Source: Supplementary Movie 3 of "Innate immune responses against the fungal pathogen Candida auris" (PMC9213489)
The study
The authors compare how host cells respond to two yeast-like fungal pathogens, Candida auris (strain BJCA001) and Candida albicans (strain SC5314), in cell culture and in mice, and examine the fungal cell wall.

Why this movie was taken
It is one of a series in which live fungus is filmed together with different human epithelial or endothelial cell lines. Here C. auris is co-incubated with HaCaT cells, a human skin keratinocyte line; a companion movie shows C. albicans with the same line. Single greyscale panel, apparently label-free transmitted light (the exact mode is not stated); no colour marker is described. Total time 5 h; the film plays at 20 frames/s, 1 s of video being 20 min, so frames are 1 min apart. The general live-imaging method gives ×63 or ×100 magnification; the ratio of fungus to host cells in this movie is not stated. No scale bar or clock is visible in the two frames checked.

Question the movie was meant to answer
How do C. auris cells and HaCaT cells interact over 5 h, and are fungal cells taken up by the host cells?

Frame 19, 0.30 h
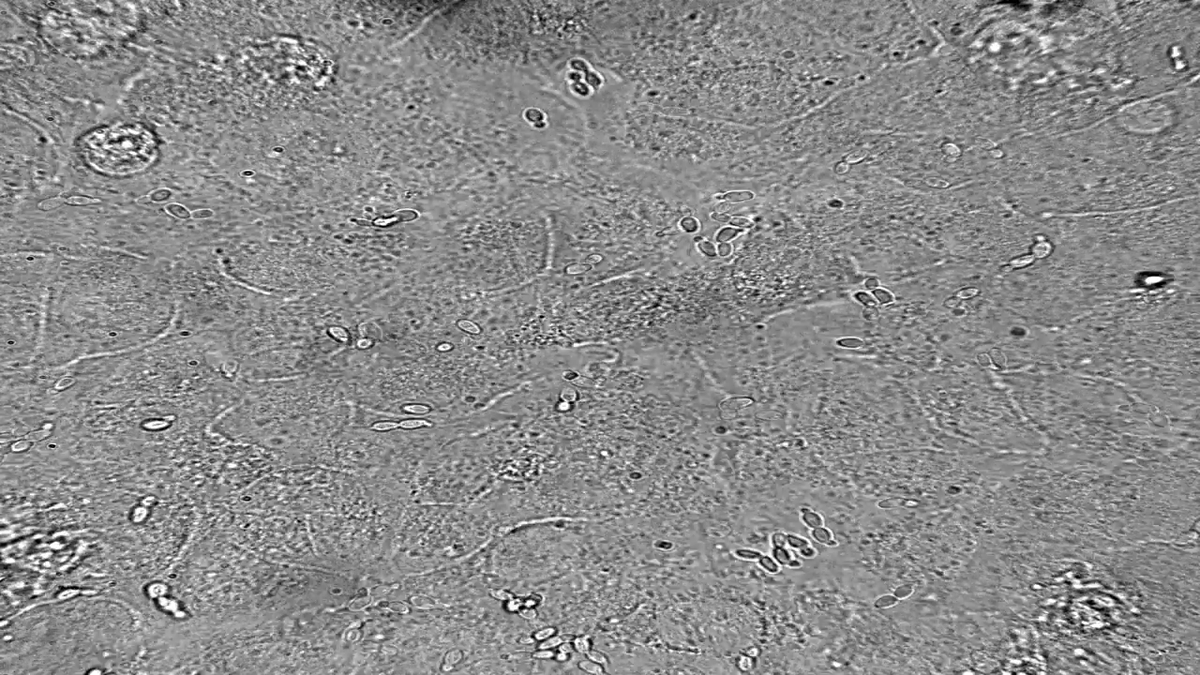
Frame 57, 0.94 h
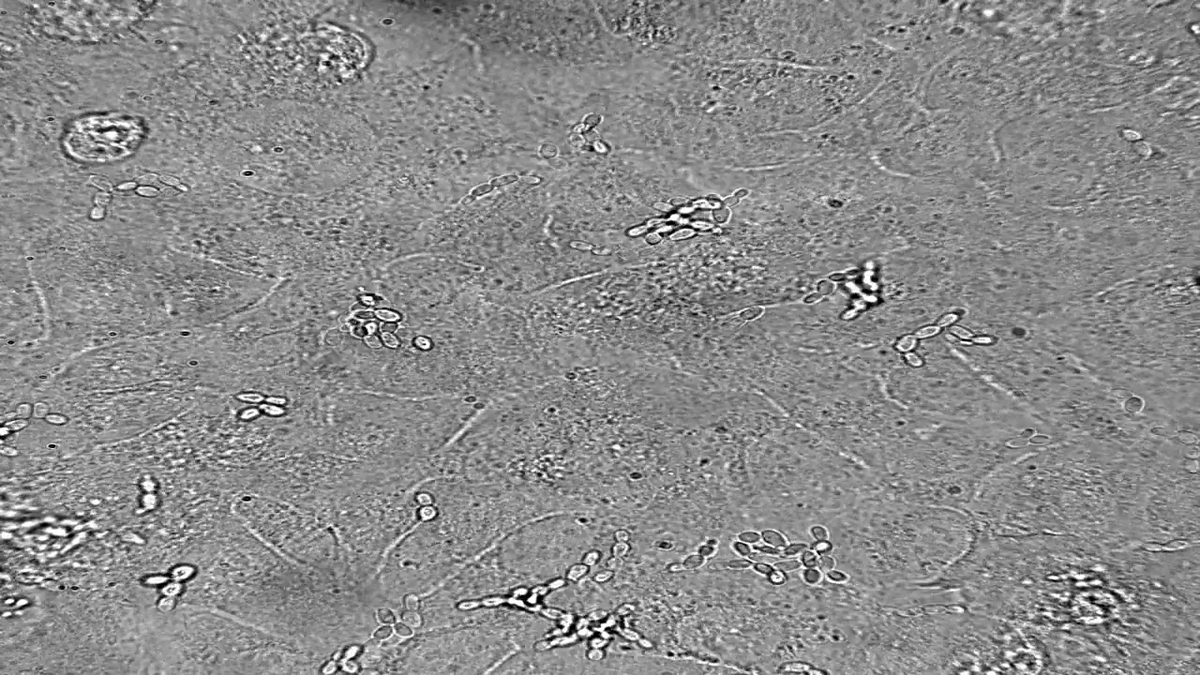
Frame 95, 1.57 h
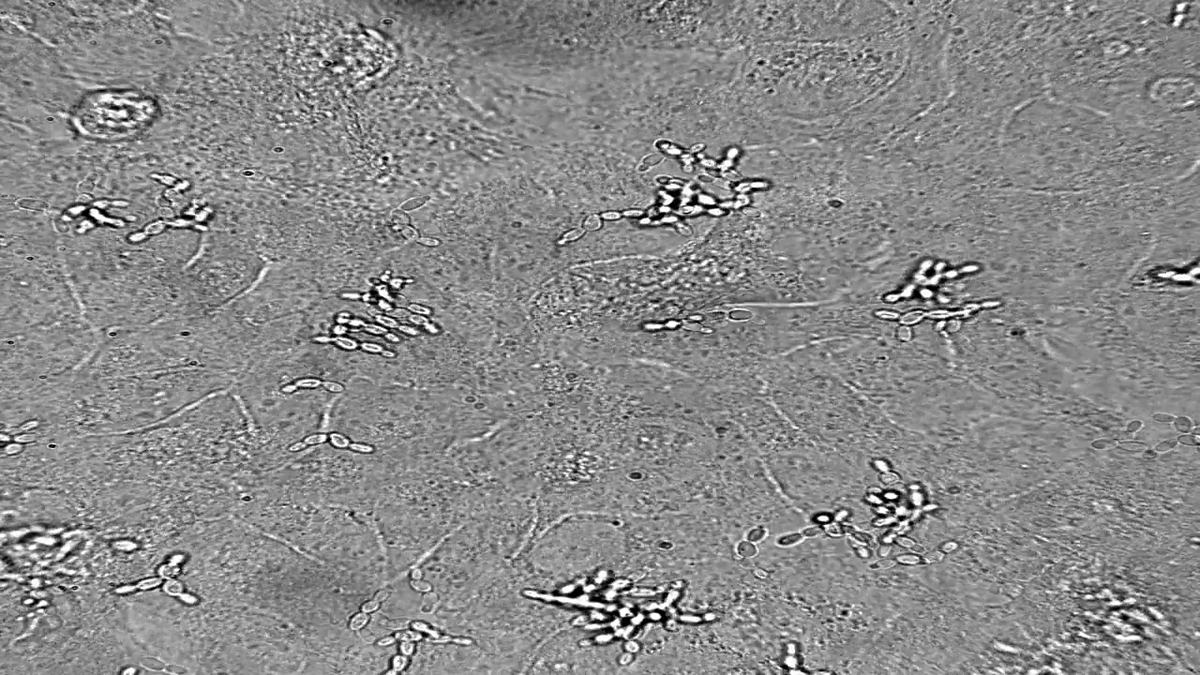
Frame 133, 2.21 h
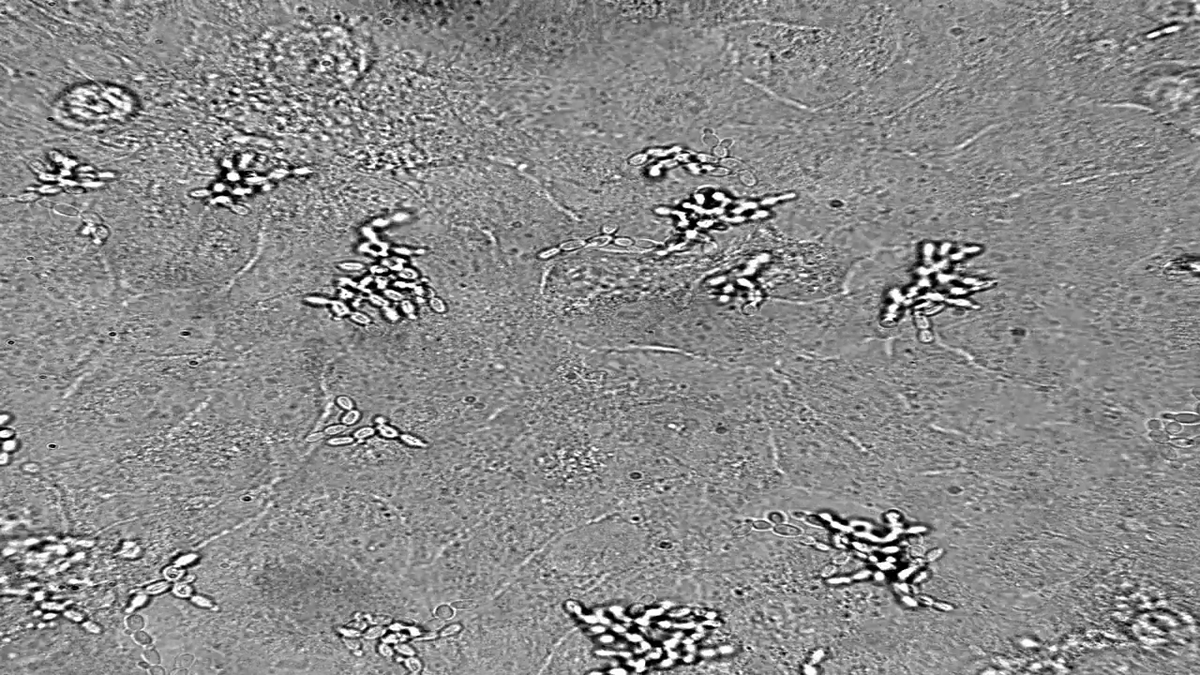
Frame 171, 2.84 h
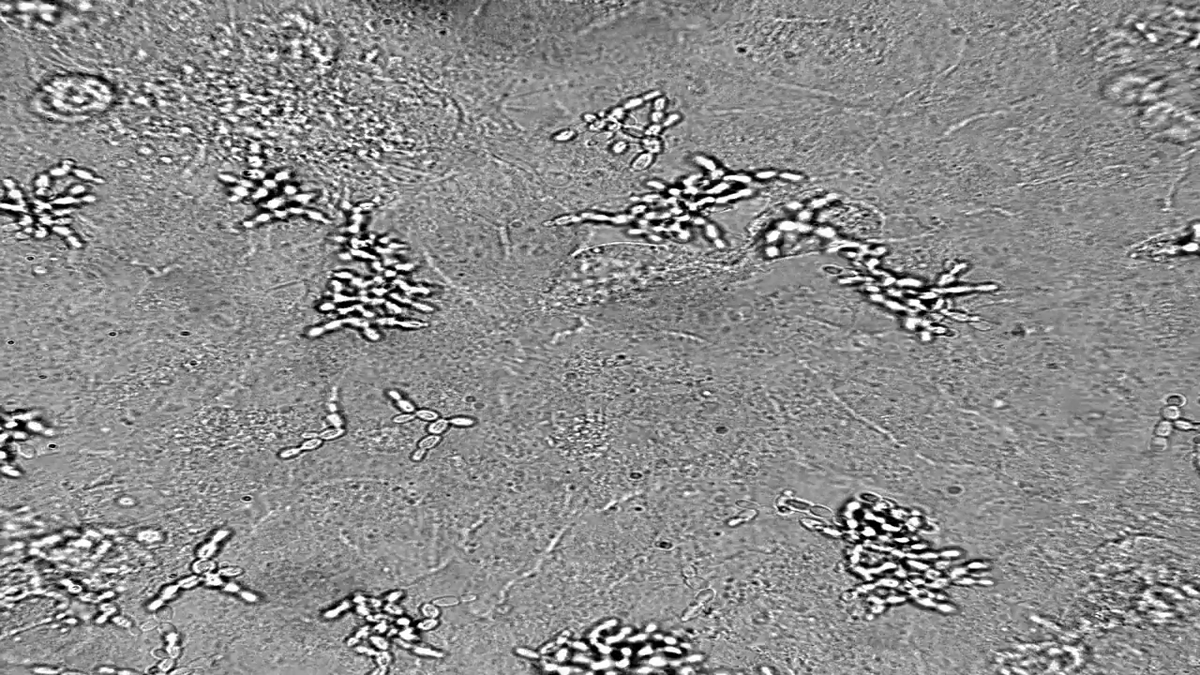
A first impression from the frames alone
C. auris grows as radial, many-armed chains, so daughters appear to stay attached through several divisions. Seen: the nearly stationary lower-left group goes from a mother-bud pair (0.30 h) to at least four joined cells (0.94 h) and a long-armed star by about 2.8-3.1 h. Other isolated groups form similar stars. Arms swing, tip and change partners as whole units, while contacts between aggregates open within minutes. Known: other work describes C. auris aggregation by failed daughter separation or by an adhesin, and describes BJCA001 as a mainly single-celled yeast. Inference: new buds mostly arise at free ends and septum splitting is slow or incomplete under these host-cell conditions, giving branched units perhaps too large for a keratinocyte to engulf. Whether the host cells or medium induce this is untested here, and capture of drifting cells adds to the larger piles.

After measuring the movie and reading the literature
Some budding yeast daughters stay attached, forming stars
In one closely followed group of the yeast Candida auris on human skin cells, four of the first five new buds stayed attached while one came off, so a small branched star grew by budding rather than by collision, whereas larger heaps also gain cells that drift in and stick.

What holds sister cells together, and whether host cells or medium cause it, cannot be tested here: there is no septum stain, no enzyme test and no host-free film. What can be asked is whether the small branched stars of Candida auris arise by growth or by collision.

One lineage on keratinocytes, at lower left, was followed every second frame, and every frame through its critical period. A mother and bud make a tip bud, then a bud beside their neck, then further tip buds, giving four cells by 0.94 h and three arms by 1.6 h. Nothing docks until about 2 h. Four of the first five buds stayed. One left at 1.45-1.5 h with its own bud, about 77 minutes after it appeared and 25 minutes after its mother budded again there. Only the founding pair and one other bud were followed longer than that before passing chains made the pedigree uncertain. Retention past the next bud is therefore seen; attachment through several divisions is not a rule.

Other evidence is mixed. Two HeLa groups, one from a single cell and one from a pair, became a chain and a star without visible loss. These lineages were chosen for staying in view, which favours retention. In the same film free singles and pairs persist and loose cells gather into a cluster. On keratinocytes the four-armed star left of centre drifted in as a chain, and the one contact I timed between a star and a heap lasted about nine minutes. Heaps are thus partly assembled from outside.

Branched chains or heaps appear in all four other C. auris films opened, but lineage retention was established only in HeLa. Chains also occur in a gap without host cells, so direct contact does not seem necessary. C. albicans makes hyphae instead.

Slow septum cutting is the leading inference, at about 45%; ordinary budding in still medium and adhesive sisters remain open. The idea that stars are too big to engulf has no support here.

The source paper prints such chains in Supplementary Fig. 5g but discusses only uptake. Failure to release daughters was proposed for other isolates in 2016, separation-defect and adhesin clumps were distinguished in 2024, this strain was called single-celled before mutation, and a time-lapse at 30 °C found no separation defect. What is left is a small live pedigree in a new setting.

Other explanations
Mechanistic alternatives to slow septum cutting:
1. Ordinary fast budding in still medium, sisters not shaken apart (~25%). For: the released bud, only ~1-2 h of certain retention, no shaken or host-free control. Against: founding pair and bud 2 outlast further budding.
2. Fully divided sisters held by adhesin or amyloid glue (~20%). For: chains stick on contact; PMC10407437. Against: the one timed chance contact opened in ~9 min. Needs septum stain or protease.
3. Pseudohyphal or filamentation-competent growth (~7%). For: some elongated cells, strain can filament. Against: discrete ellipsoids, narrow necks, a bud beside the neck.
4. Aggregative mutant in the stock (~3%); no genotype data.
Alternative to the description: small stars built mainly by docking, excluded for the HaCaT lower-left star to ~frame 125 and not seen in two HeLa groups; true in part for heaps and not excluded for stars I did not trace. Imaging artefact <1%.

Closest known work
Nearest: PMC4990711 (opened): some C. auris isolates fail to release daughters and form undisruptable aggregates; inferred from static images, other strains. 
PMC10957086 (opened): adhesin/medium clumps versus echinocandin-induced separation-defect clusters radiating from a centre; a non-aggregative clade I strain did not clump in drug-free RPMI.
PMC10944540 (opened): same strain BJCA001 called single-celled; attached clusters come from mutations in mice.
PMC10407437 (opened): minute-interval time-lapse in YPD at 30 °C, no separation defect; more clumping at 37 °C in all isolates.
PMC8172162 (opened): BJCA001 morphology; no attached chains in passages read.
Abstracts only: PMC11580408, PMC7067593, PMC7316489, PMC11537075.
Left as new: a live pedigree, in an apparently wild-type clade I strain in mammalian cell co-culture, showing both retention (4 of 5) and a late release (1 of 5). The process itself is known.

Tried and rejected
- Automated fungal area: shows growth but cannot tell budding from docking; lineages scored by eye, one scorer.
- Docking as origin of the lower-left star: rejected to frame ~125.
- Attachment through several divisions as a rule: rejected, 1 of 5 released.
- Budding mostly at free ends: only partly right.
- Central-left star as an in-place lineage: rejected, it drifts in.
- HeLa central cluster as clonal: rejected, cells gather.
- Bent chain named by the first reader: not traced as a pedigree.
- A549 crop: not continuous enough to score. HUVEC: overview only.
- Absolute need for host contact: not supported by one HeLa gap.

